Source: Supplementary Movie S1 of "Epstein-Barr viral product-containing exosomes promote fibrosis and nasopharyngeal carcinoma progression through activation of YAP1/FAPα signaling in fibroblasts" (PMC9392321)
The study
The authors isolate primary human fibroblasts from nasopharyngeal biopsies, treat them with exosomes (small vesicles released by cells) collected from cultured carcinoma cells with or without Epstein-Barr virus, and test how the fibroblasts respond.

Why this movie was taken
It is the vehicle control. The fibroblasts receive PBS only; two companion movies show fibroblasts given exosomes from virus-negative HK1 cells or virus-positive HK1EBV cells. Single panel: a phase-contrast image (grey) overlaid with red fluorescence. According to the methods, the red is LifeAct-RFP, which labels the actin cytoskeleton, and cells were kept at 37 °C and 5% CO2 and imaged every 2 min. The frames carry no clock, so the total duration and the time since PBS addition are not known; the fibroblast strain is not stated. Scale bar 50 µm.

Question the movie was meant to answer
What do the shape, actin organisation and movement of individual fibroblasts look like over time when only vehicle is added?

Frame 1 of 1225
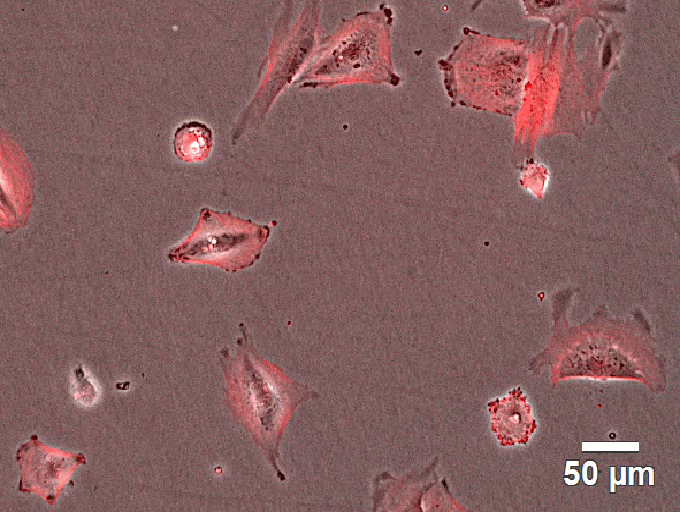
These primary human fibroblasts move and hold their shape through actin: polymerisation pushes out lamellipodia, while myosin pulls on stress fibres anchored to the substrate at focal adhesions. In fibroblasts generally, the balance of protrusion, adhesion and contraction decides whether a cell spreads, polarises or crawls. LifeAct-RFP reports where filamentous actin lies, and this PBS control asks what that machinery does without carcinoma exosomes, setting the baseline for the two exosome movies.

The cells are sparse, so most have free space around them, and they are already diverse. Several are spread, with actin along inward-curved edges strung between pointed corners, the shape expected of a contractile cortex held at a few adhesion sites. In the cluster, one cell carries dense parallel actin bundles, probably stress fibres under tension, though overlap or higher LifeAct expression could add to its brightness. The crescent-shaped cell looks polarised: its straight, actin-lined edge is probably the rear, opposite a broad, thin lamella, but one frame cannot show whether it is moving. A few compact, phase-bright cells are poorly spread; they could be still attaching, dividing, retracting or dying. The dark-knobbed margins of some cells suggest ruffles or small blebs, which later frames can test.

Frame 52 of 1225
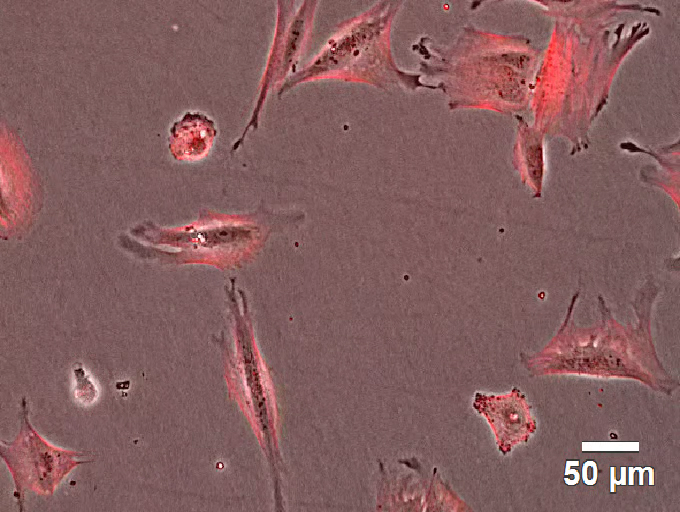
The fibroblasts are breaking symmetry: many give up broad or compact outlines for a long axis with a few protrusions. If each movie frame is one 2-min acquisition, this took about 100 min. The compact cell below the cluster spread into a spindle by frame 18, so it was viable and poorly spread rather than dying; it slid partly clear of the bundle-rich cell but still touches the cluster. The lower central cell lost its side extension while both ends lengthened, probably because contraction along its flanks outweighed protrusion there as actin polymerisation and adhesion continued at the tips. The central cell kept its dark-knobbed margin until about frame 35, then pushed out thin, LifeAct-poor lamellae at both ends, which suggests ruffling gave way to adherent protrusion.

The crescent cell barely moved while its lamella narrowed into separate extensions, weakening my reading of it as a front–rear polarised migrator. The round cell flattened as its outline grew by about a fifth and lost its phase-bright look, but it neither polarised nor divided: it was still spreading, and mitosis is less likely. Vehicle-treated fibroblasts therefore remodel actively without exosomes.

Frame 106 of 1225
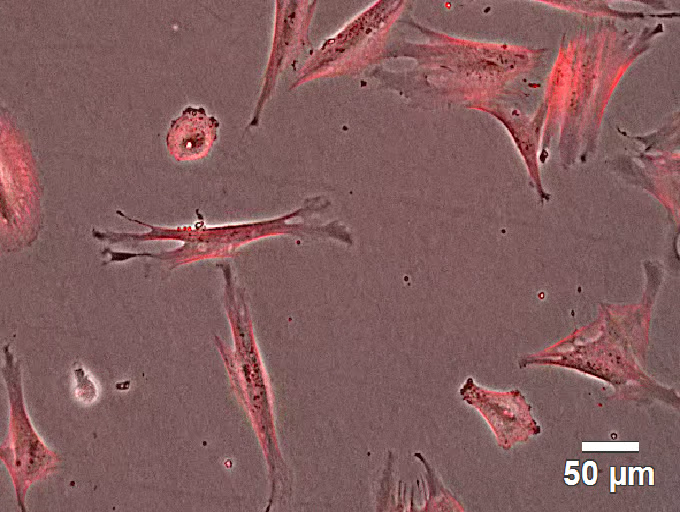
The fibroblasts keep polarising along single axes, and actin tension and protrusion now seem to act in different places: concave flanks hold while tips explore. The central cell lengthens from both ends by about 60 µm in all (roughly 108 min at 2 min per frame). Its tips fork and its actin-lined waist narrows, yet its body stays put, probably because opposing adhesions balance the pull. The lower-left cell likewise trades its star shape for a spindle.

Beside the cluster, a neighbour's process still touches the left cluster cell at frame 58 and is withdrawn by about frame 79. The left cluster cell starts to spread a broad, LifeAct-poor lamella along it from about frame 58, before that withdrawal is complete, so it is not simply filling a gap left behind. Contact-induced retraction of the neighbour is possible but unproven. The small spindle stays with the cluster, its upper end broadening against the left cell.

The crescent cell merged or resorbed its side extensions into a three-cornered shape, again without travelling. The round cell keeps flattening and becomes slightly oval, but sends out no process. So far, vehicle-treated cells reshape more than they migrate.

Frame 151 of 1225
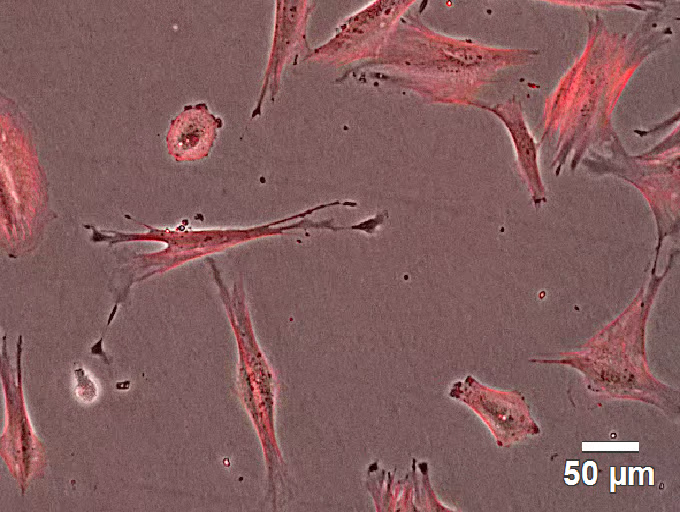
The central fibroblast opens a second protrusive axis, so my single-axis description no longer fits it. A thin, LifeAct-poor lamella spreads obliquely from its flank, then advances about 70 µm between frames 121 and 151 (about 1 µm/min at 2 min per frame). Behind the leading tip it narrows to a stalk. Actin assembly and adhesion at the tip, with contraction behind it, would probably do this. One branch at the opposite end also advances behind a small fan while its sister thins, yet the body drifts only about 15 µm, toward the side with the new lamella.

The bundle-rich cluster cell briefly reaches the small spindle's tip near frame 121, then its fingers shorten and the two cells part. A right-hand neighbour's lamella reaches the bundle-rich cell over the same period, so contact-triggered retraction is possible, as is simple adhesion failure. Contact does not always end in withdrawal: the three-cornered cell meets a neighbour's process by about frame 121, and they remain joined. The round cell stays unpolarised.

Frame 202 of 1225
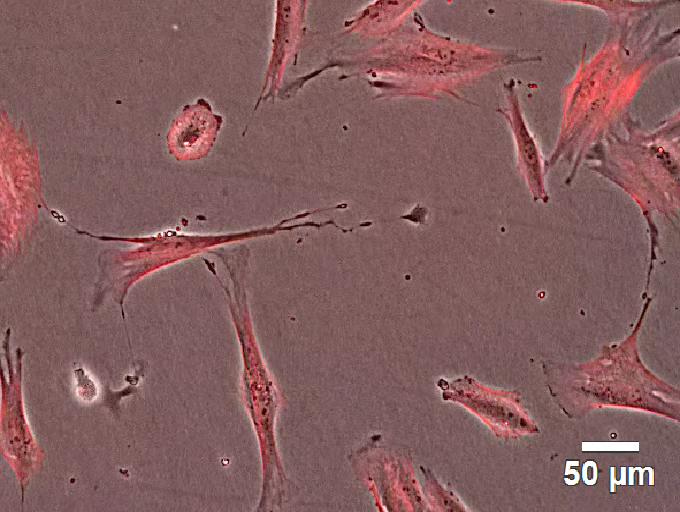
The central fibroblast's leading tips are outrunning the processes behind them: advancing fans drag stalks into beaded threads while the cell body creeps only about 10–25 µm, away from the farther-travelling fan. That fan moves about 40 µm further (about 0.4 µm/min at 2 min per frame), and from about frame 168 no link behind it can be seen. It keeps advancing, so it is either held by a thread too thin to resolve or a severed, crawling fragment; fish keratocyte fragments without a cell body can crawl or sit still and round (PMC5206284). The flank protrusion withdraws by about frame 168, then extends a second fan on a similarly thinning stalk. At the opposite end, the cell touches a broad neighbour by about frame 177, leaving a beaded bridge. The thinning probably reflects tension on processes losing cytoplasm and actin.

The parting I described in the cluster was temporary: the bundle-rich cell's fingers rejoin the small spindle by frame 177. The spindle's thin link to the left cluster cell is gone by frame 202, as that cell extends a process on its far side. The three-cornered cell replaces its lateral spike with a thin lamella.

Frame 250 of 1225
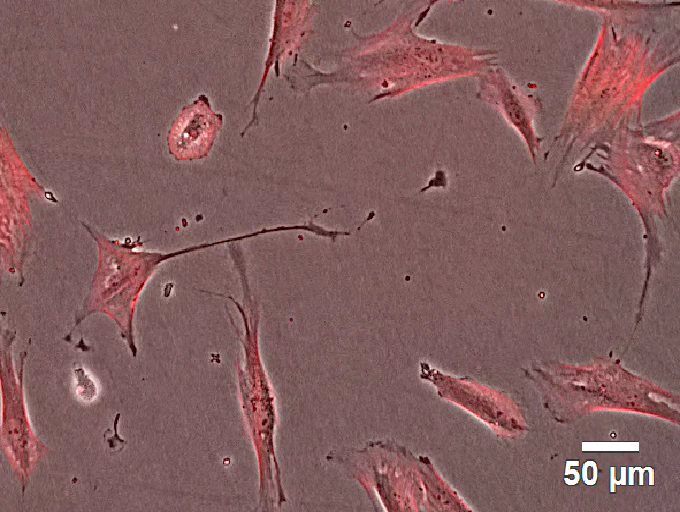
The central fibroblast has converted stretching into travel. Its body shifts about 40 µm toward its multi-pronged end, mostly after frame 218, and rounds up into a four-cornered shape. The opposite process becomes a long, LifeAct-poor tail whose branches shorten and collapse together. Probably the forward adhesions outlasted those in the rear, so contraction hauled the cell body forward, even though the bridge to the broad neighbour has parted.

The cell also appears to have shed pieces. Its first fan keeps changing shape and moves about 35 µm obliquely while the parent retreats, which favours my severed, crawling fragment over a tethered tip. The second fan's stalk breaks up by about frame 226, leaving another isolated piece.

The small spindle withdraws its lower end, broadens and moves up against the left cluster cell. The three-cornered cell draws in its upper corner gradually, mostly before frame 235, while the arm to its neighbour thins to a thread that is faint by frame 250; that slow thinning fits cytoplasm leaving a held process better than a sudden detachment. Vehicle-treated cells therefore do migrate, in episodes; the round cell still does not.

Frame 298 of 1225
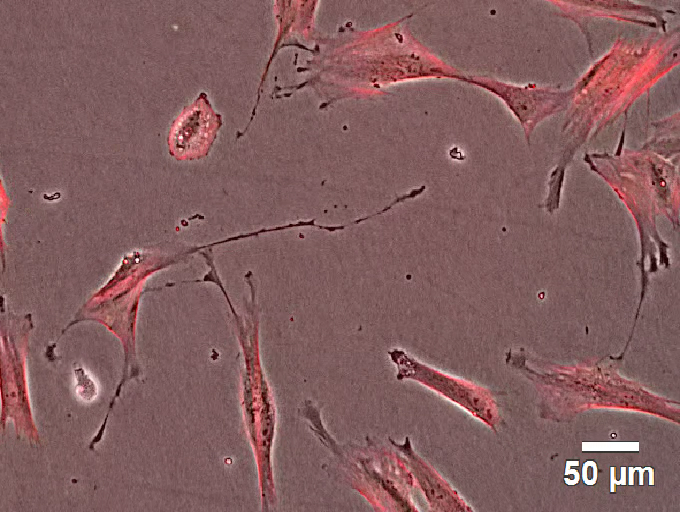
The central fibroblast interrupts its travel and repolarises. The corner nearest the round cell collapses, mostly between frames 282 and 298, while the tail's base broadens and actin bundles align with it. Loss of that adhesion probably let tension concentrate along the axis still held. The tail is not just a passive rear, as I implied: its tip advances about 60 µm by frame 274 (roughly 1.3 µm/min at 2 min per frame), then stops and thins into beads.

The isolated piece ahead of that tip stops moving and rounds up, as an anucleate fragment running down might. Another piece rejoins the lower process by frame 290, so I was too quick to call such pieces shed; some may stay tethered by unresolved threads.

The spindle below sends a fan to the tail's base by frame 290, and within eight frames it thins to threads, consistent with tension or contact-induced retraction. The small spindle regains a bridge to the left cluster cell and joins the bundle-rich cell. The round cell remains unpolarised.

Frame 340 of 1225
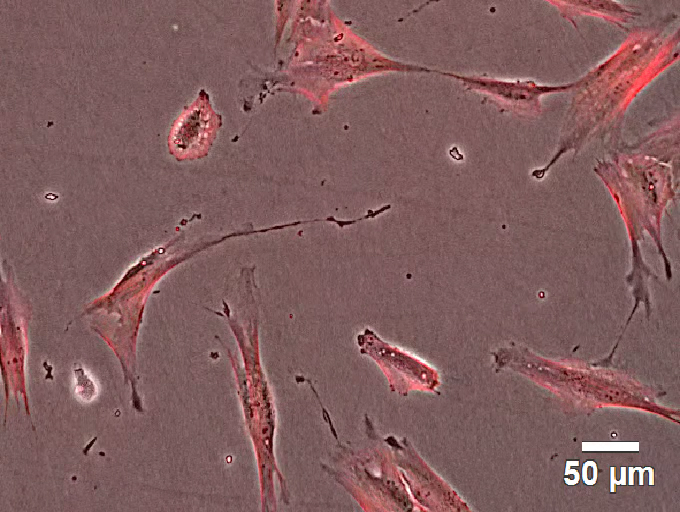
Retraction now dominates, and in two fibroblasts it delivers real travel. The solitary rod-shaped cell crawls with its knobbed end leading: the front gains about 30 µm and the rear about 55 µm (roughly 0.4 and 0.7 µm/min at 2 min per frame), so the cell shortens. LifeAct intensifies at the rear, which trails fine retraction fibres, as expected if myosin contraction is peeling rear adhesions off, though compaction also raises signal. This weakens my early link between knobbed margins and poor adherent protrusion: here they lead.

The left cluster cell's body shifts about 50 µm toward its upper neighbour, mostly after frame 312, stretching its bridge to the small spindle without breaking it.

The central fibroblast's lower process breaks near frame 310, leaving isolated pieces, so shedding now looks more likely again; its stump then re-extends by about 20 µm rather than retracting. The tail tip recedes about 30 µm. The spindle below loses its threads to that cell by frame 333, while a separate lamella broadens at its upper end. The round cell is now oval, about one and a half times longer than wide, but still extends no process.

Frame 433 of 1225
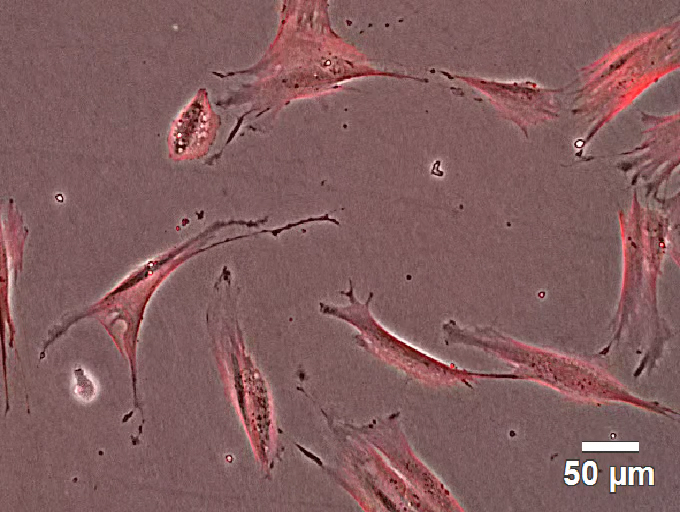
The rod-shaped cell stops behaving as a one-way migrator: its LifeAct-rich former rear becomes protrusive. By frame 355 that end has sent out a thin process about 75 µm (near 2.5 µm/min at 2 min per frame). One strand is cut off by frame 387, but another has met the neighbouring spindle and persists as a taut bridge. The knobbed end then advances about 40 µm, mostly after frame 402. A contractile rear can evidently switch to protrusion, probably through local Rac activation, though nothing here reports it.

The right-hand cell's thread to that same spindle thickens into a broad lamella while its opposite edge withdraws about 45 µm. Thinning is therefore reversible, not always a prelude to severing as I implied: some threads are tracks that cytoplasm refills.

The left cluster cell fans out beside the round cell, which does not respond, and its bridge to the small spindle finally breaks by frame 433. The central fibroblast loses about 45 µm of tail while extending a new opposite process.

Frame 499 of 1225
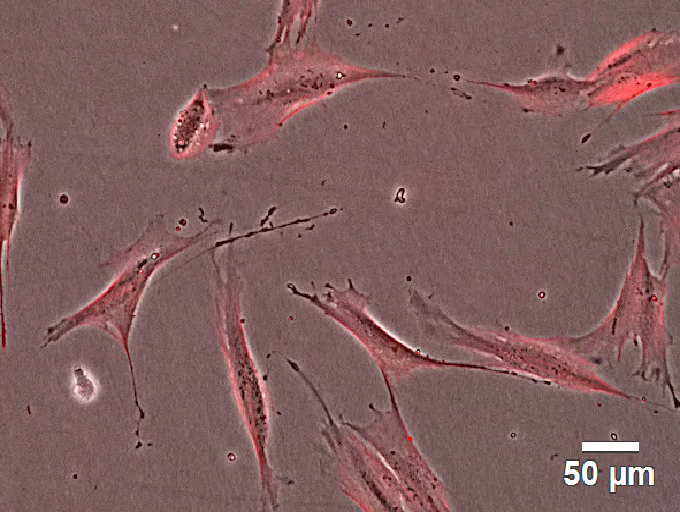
The fibroblasts are knitting contacts into a loose network, and these contacts now mostly last. The rod-shaped cell bulges from its flank as the cell below raises a corner, and the two are joined by about frame 466. That link then narrows to a taut strand while the knobbed end advances about 30 µm and the older bridge lengthens. The right-hand cell spreads onto the neighbouring spindle, leaving a smooth arc between them, probably tensioned cortex strung between adhesions. The left cluster cell's fingers fill into a lamella that meets the still-unpolarised round cell. Contact-induced retraction is thus not the rule here, though whether junctions form is unknown.

The spindle below the central fibroblast extends both ends by about 25 µm within 11 frames (about 1.2 µm/min at 2 min per frame), then reaches that cell's tail. The central fibroblast draws its cytoplasm out of the tail, leaving a beaded strand on a barely visible thread, while new LifeAct-poor lamella spreads from its flank: the distal adhesions outlasted the cell's investment in them.

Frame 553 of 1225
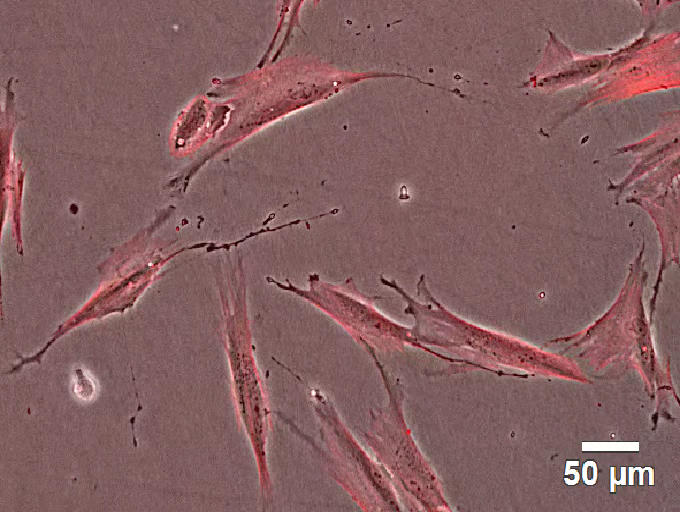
The fibroblasts are withdrawing side processes and realigning along long axes, often beside a neighbour. The small spindle retracts its far tip by about 55 µm by frame 511 (above 2 µm/min at 2 min per frame), then lies along the bundle-rich cell, which sends out a LifeAct-poor process with a forked tip. The rod-shaped cell and its neighbouring spindle likewise come to overlap in parallel, as that spindle's opposite tip recedes about 35 µm. Adhesion failure followed by contraction probably drives these withdrawals, and contact may guide alignment.

The central fibroblast drains its lower process to a beaded thread by about frame 526 and pulls the corner in by about 547, while its left end extends by about 35 µm, mostly after frame 535. Its other end rejoins the beaded tail strand, so I wrote off that connection too early.

The left cluster cell elongates, extending a process about 50 µm past the round cell; a second process on the other side has withdrawn by frame 553. The round cell keeps a compact oval outline, but from about frame 520 a dark, curved fold widens along its border with the left cluster cell. Either cell could own it, so the contact is no longer inert.

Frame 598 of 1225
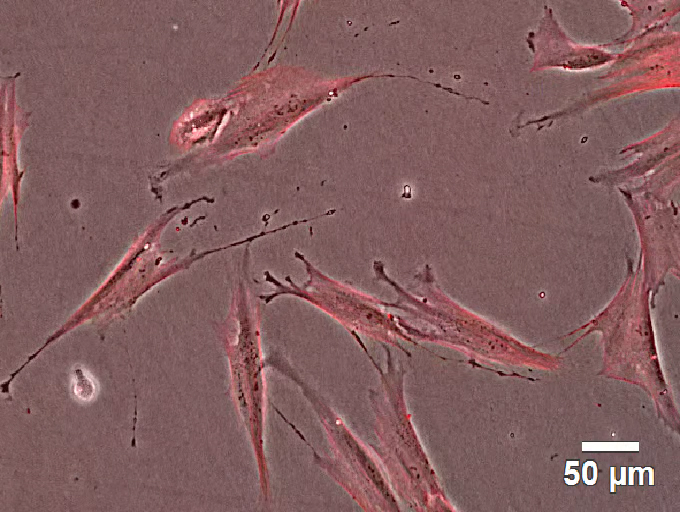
The fibroblasts are trading broad margins for narrow processes, some of which probe repeatedly for neighbours. The central fibroblast withdraws its upper flank lamella and gains a continuous LifeAct-rich edge there, probably cortical tension redrawn between two adhesions, while a thin process extends about 35 µm from the end of that flank. The cell keeps its beaded tail, so that end now forks.

The left cluster cell's process shortens by about 25 µm by frame 575, then re-extends past its former reach by frame 598. Its retreat was therefore a reversible protrusion cycle. The round cell finally responds beside it: between about frames 560 and 598 it swings its long axis toward that of the left cluster cell and spreads along the shared border. Contact may guide this turn, though overlap hides which cell owns the border.

The rod-shaped cell splits its leading end into several prongs, while its partner spindle's far tip recedes about 25 µm from the right-hand cell, leaving a thread. Below them, a fibroblast sends out a LifeAct-poor process about 40 µm between frames 583 and 591 (near 2.5 µm/min at 2 min per frame), reaching the spindle below the central fibroblast, whose upper fan has narrowed.

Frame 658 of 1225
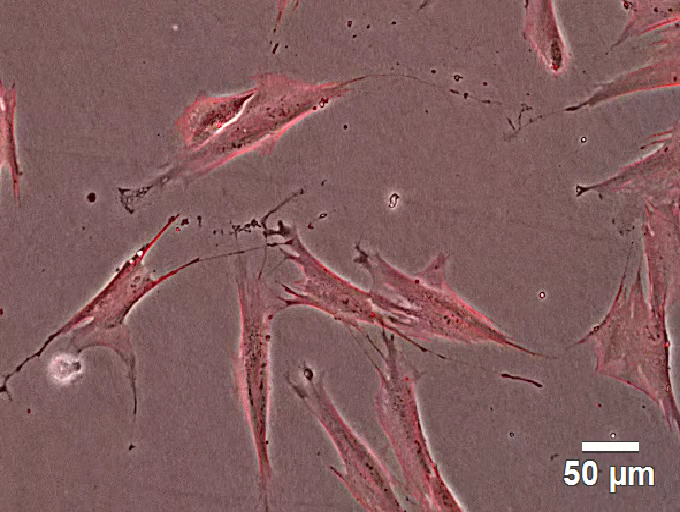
The formerly round cell completes its change of shape: between about frames 622 and 658 one end is drawn to a point along the left cluster cell, while the rest keeps a LifeAct-lined margin. Elongation followed prolonged contact, although contact need not be the trigger.

The central fibroblast shifts protrusion to its lower flank. From about frame 618 a LifeAct-poor lamella opens there and one horn follows the thread and beads left by the lost process, a remnant that probably served as a track. The other horn reaches the nearby phase-bright object by about frame 646, and within ten frames the object turns and moves about 20 µm, probably pulled by the contact. The cell's forked end contracts meanwhile: the upper prong shortens by about 30 µm and LifeAct concentrates in both arms, probably as actin bundles under tension. The tail thread meets the rod-shaped cell's advancing prongs.

Elsewhere contacts fail. The lower fibroblast leaves the central spindle by frame 618 and its tip swells; the small spindle parts from the bundle-rich cell and moves off, rounded end trailing. The bundle-rich cell's process recedes about 45 µm, leaving threads.

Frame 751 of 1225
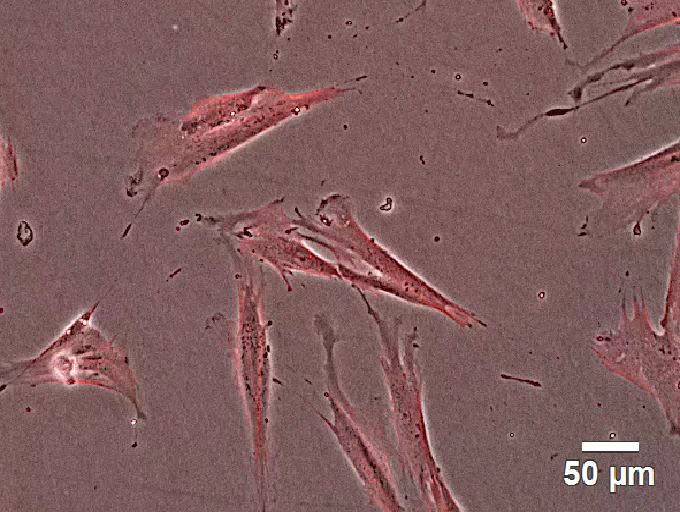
The fibroblasts turn probing into repolarisation: abandoned arms are pulled in as broader fronts take over. The central fibroblast loses its link to the rod-shaped cell by about frame 685 and soon that arm. A branch from the left cluster cell touches the upper arm by about frame 697, but between frames 715 and 718 the arm snaps back about 35 µm and a bead is left on the branch. At 2 min per frame that is at least 6 µm/min, faster than protrusions seen so far, as expected of stored tension released when a distal attachment fails. The LifeAct-poor flank lamella fills with cytoplasm and actin, becoming the main body around the phase-bright object, without proof of engulfment.

The partner spindle parts from the right-hand cell and resorbs its side corner. It then advances its upper end about 45 µm alongside the rod-shaped cell, which spreads over the beaded remnants.

The bundle-rich cell re-extends along its old threads by frame 705, supporting my track idea. The lower fibroblast's swollen tip is protruding again by about frame 676, and a new process grows about 35 µm after frame 735. The left cluster cell replaces a transient process with a lamella beside the elongated formerly round cell.

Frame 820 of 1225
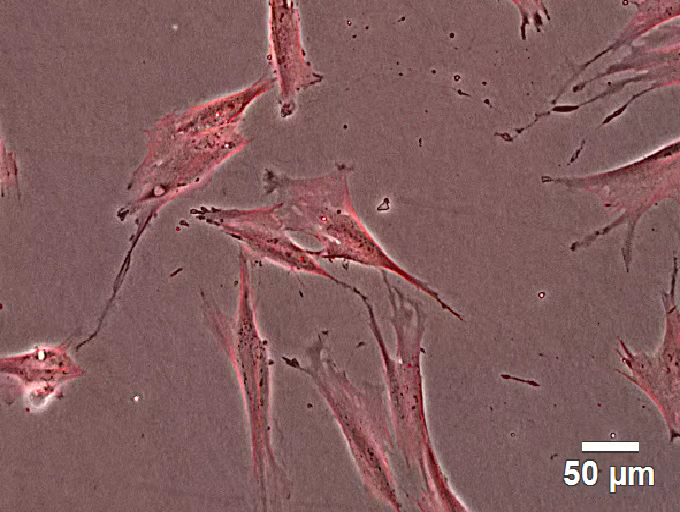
The left cluster cell and its formerly round neighbour swap ends: protrusion moves to one pole as the other lets go. From about frame 774 their lower end sends a LifeAct-poor fan about 95 µm (roughly 1 µm/min at 2 min per frame). Its stalk narrows to a taut strand as the tip meets the central fibroblast by frame 820. The opposite pole draws in slowly at first, then snaps back about 40 µm between frames 808 and 811 (at least 6 µm/min). A fibroblast arriving from above had touched their upper corner from about frame 784, and at frame 808 its own tip touches the pole. That timing allows contact-induced retraction, but an overstretched attachment giving way would look the same.

The central fibroblast withdraws about 65 µm of its far corner, beginning well before the strand arrives, so contact did not start it. Its phase-bright object shifts with it by about 30 µm, so it is probably attached or internal.

The partner spindle widens its leading lamella while its rear thins and keeps LifeAct, probably as contractile bundles. The lower fibroblast's regrown process thins to a thread, retracts by about frame 797, then reopens as a broad fan.

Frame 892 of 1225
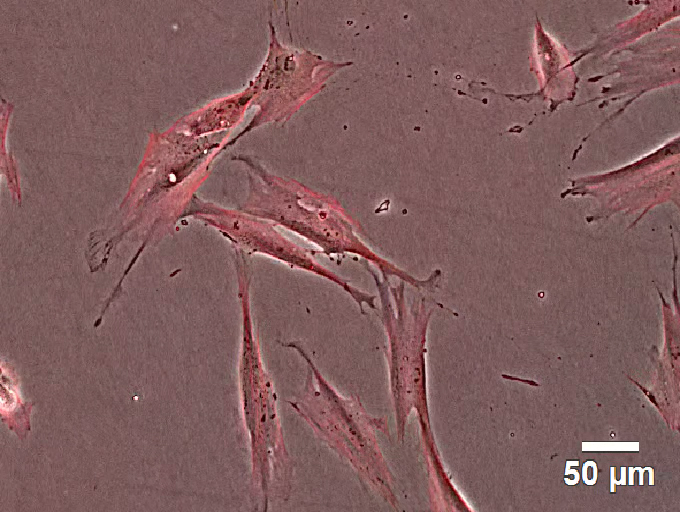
The paired cells' link to the central fibroblast fails, but they keep the same polarity. Their strand thins until about frame 859 while the central fibroblast's near end barely moves. The strand then parts and that end recoils about 40 µm between frames 862 and 871 (above 2 µm/min at 2 min per frame), carrying its phase-bright object about 15 µm. Recoil at the moment of parting suggests the strand had been holding a tensed cell edge, rather than a steady retreat slowly overloading it. The stump regrows about 30 µm between frames 880 and 892 to where a severed bead lay, again supporting reuse of a track, while a ribbed, LifeAct-poor fan opens beside it.

The fibroblast from above does not repel the pair: they stay joined as it slides a thin process along their flank. That weakens contact-induced retraction as the cause of their pole's collapse. The newcomer then pulls in its rear, leaving retraction fibres, and compacts into a triangle.

The rod-shaped cell's prongs meet the pair by frame 892, and its opposite arm pulls back to a short fork. Its partner resolves two front corners into one taper, probably as one adhesion outlasted the other.

